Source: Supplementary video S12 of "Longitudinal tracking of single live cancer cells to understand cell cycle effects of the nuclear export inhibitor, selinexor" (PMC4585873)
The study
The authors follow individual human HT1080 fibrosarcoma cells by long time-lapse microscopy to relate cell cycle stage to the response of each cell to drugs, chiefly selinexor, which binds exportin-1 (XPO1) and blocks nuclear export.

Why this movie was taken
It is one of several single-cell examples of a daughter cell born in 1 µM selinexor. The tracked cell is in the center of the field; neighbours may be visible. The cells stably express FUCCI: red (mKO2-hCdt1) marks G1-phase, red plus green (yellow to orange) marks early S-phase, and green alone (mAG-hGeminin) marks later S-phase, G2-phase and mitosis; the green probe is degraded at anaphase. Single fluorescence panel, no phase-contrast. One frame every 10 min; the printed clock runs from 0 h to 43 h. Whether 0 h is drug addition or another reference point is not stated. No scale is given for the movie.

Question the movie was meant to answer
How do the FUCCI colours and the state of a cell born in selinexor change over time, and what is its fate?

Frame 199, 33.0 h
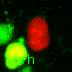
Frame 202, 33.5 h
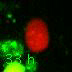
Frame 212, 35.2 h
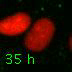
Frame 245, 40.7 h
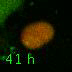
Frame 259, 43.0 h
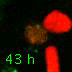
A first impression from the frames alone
Exit from a 38 h G1-like state follows within about half an hour of the Cdt1 dispersal, and death follows about 4 h after recovery. Seen: after roughly 38 h without geminin probe, the probe starts rising near 37.8 h, just after Cdt1 returns at about 37.5 h, and the nucleus collapses at 41.5 h. Inference: one event may have lifted the arrest, for example by releasing trapped nuclear CDK inhibitors. Alternatively, rounding, probe rise and collapse may be successive steps of a cell already failing. Death soon after a late exit from arrest suggests that leaving the arrest, and not the arrest itself, could be the dangerous step. One cell cannot separate this from coincidence.

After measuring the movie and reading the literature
Late S-phase signal follows one nuclear dimming
In one drug-arrested cancer cell the red nuclear marker faded and came back at about 37 hours, the first S-phase marker appeared during its return and the cell died 4 hours later, but two other cells switched on that marker without any such fading and lived much longer.

What cannot be tested comes first: this movie has no envelope marker, p21 reporter, CDK2 sensor, DNA-synthesis label or phase image, so the proposed cause is untested.

A daughter cell born in selinexor stays red and G1-like for about 37 h. Red sags from 33 h, steps down at 35.3 h, and by 36.8-37.0 h the nucleus is a faint haze while neighbours stay bright. Within 40 minutes red returns (44 to 165) in a smaller, indented nucleus that later regains its size. Geminin probe, corrected for bleed-through, is flat to 37.0 h and then climbs. Eighteen fits, with and without allowance for dilution, put onset at 37.15-37.60 h, intervals 36.95-37.80 h. The nucleus collapses at 41.5 h. The described sequence is real.

It is 1 cell of 6. The detector that finds this dip finds none in five other selinexor cells, though it recovers 81-100% of copies of the dip inserted into those traces. Two of those five turn green after a red period, at 18.8 and 3.0 h, both without a dip, and they last about 22 and 36 h more. A dip is not needed for exit, and quick death need not follow. Most daughters that die do so red, 81% in the text and 84% in a legend, so leaving arrest is not shown to be the dangerous step.

Whether the dip is a leak is uncertain. The stepwise start and haze favour it; but the surround gains too little red to account for what the nucleus loses, so a cell lifting out of focus is a serious rival. The close timing may reflect a failing cell, a causal leak, or chance; the pairing was picked after the fact. Geminin rise alone does not prove DNA replication.

The source paper plots the same sequence in Fig. 4d, without comment, on a time axis about 1.25 times the movie clock, with a caption calling the cell yellow from about 10 h, which the movie contradicts. Fig. 5d contains one yellow daughter death, probably this cell. Late exit followed by death is already in the text.

The nearest mechanistic paper, PMC10329659, links envelope stress to cycle stage, p21 and apoptosis; XPO1 inhibition is known to disturb envelope repair machinery. My searches found no report of a rupture ending a G1 arrest under export block. I leave that at about 10%, for this cell only. Deciding it needs p21 and CDK2 reporters with an envelope marker, aligned on many such dips.

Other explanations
1. Successive steps of a failing cell (35%). For: red sags from 33 h; refilled nucleus smaller and indented (area about 600 to 374-450 px); death follows. Against: size recovers and it looks even for about 2 h before collapse.
2. Unrelated late S-phase entry (40%). For: S13 and S16 do it without a dip (2 of 2). Against: tight timing in S12.
3. Defocus or rounding makes the dip (40%, can overlap with 1 or 2). For: summed local red falls 2.6-fold; surround gains little; no phase image; optics for S12 not stated. Against: neighbours bright and sharp, stepwise start, outline persists in haze. Onset timing is little changed because both channels would dim together.
4. An earlier green onset hidden by the dip (under 10%): intervals in 18 fits do not go below 36.95 h.
5. Green rise from failing proteolysis, not S phase (20%, can overlap with 1): cannot be excluded; S12 died before red could clear as it did in S13.
6. Leaving arrest is the dangerous step: not supported. Most daughters that die do so red: 81% in the text, 84% in Fig. 5 legend. S11 and S15 die red; S13 and S16 live 22 and 36 h after green onset.

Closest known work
Nearest opened: PMC4585873 (source). Same cell and sequence plotted in Fig. 4d; late S entry then death reported. Left over: the measured onset relative to the dip, and that the dip is absent in 5 other cells.
Nearest on mechanism, opened at passages: PMC10329659: FUCCI glioblastoma cells under mechanical nuclear envelope stress; G1 more resistant than S/G2, p21 protects, poor repair leads to apoptosis. Same: envelope damage, cycle stage, p21, death. Differs: the cycle affects damage; rupture lifting a G1 arrest is not shown in those passages.
PMC12715200, opened at passages: leptomycin B on XPO1 enlarges LEMD2 foci in CHMP7-NLS cells and, with LRRC59 loss, spreads repair machinery from interphase ruptures. No cell cycle exit.
PMC8324300, opened at passages: CHMP7 export signals; NES-mutant CHMP7 sequesters LEM2. No cell cycle exit.
Abstracts only: PMC8657813 (interphase rupture and repair), PMC5364389 (p21 level and G1 arrest).

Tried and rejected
Green bumps at 30-33 h as earlier onset: rejected, neighbour or debris. Hidden onset before about 36.95 h: rejected in 18 fits. My first draft gave 37.2-37.3 h as firm; wider windows move it to 37.6 h, so the range is now wider. Leak probability lowered because the surround does not gain what the nucleus loses. Detector misses 13-19% of inserted dips in S11 and S13, so a missed dip there is possible; brief saturation in S13 red could also hide a shallow one. S13 and S16 low red ratios (0.25, 0.43) are one-way loss in green cells. S14 neighbour with red through its body (f258-275): possible lasting leak without visible green, crosses the field, not counted. S14 red-only view was mostly phase and unusable. Automatic areas at 32-33 h and after 41.5 h merge neighbours and were ignored.

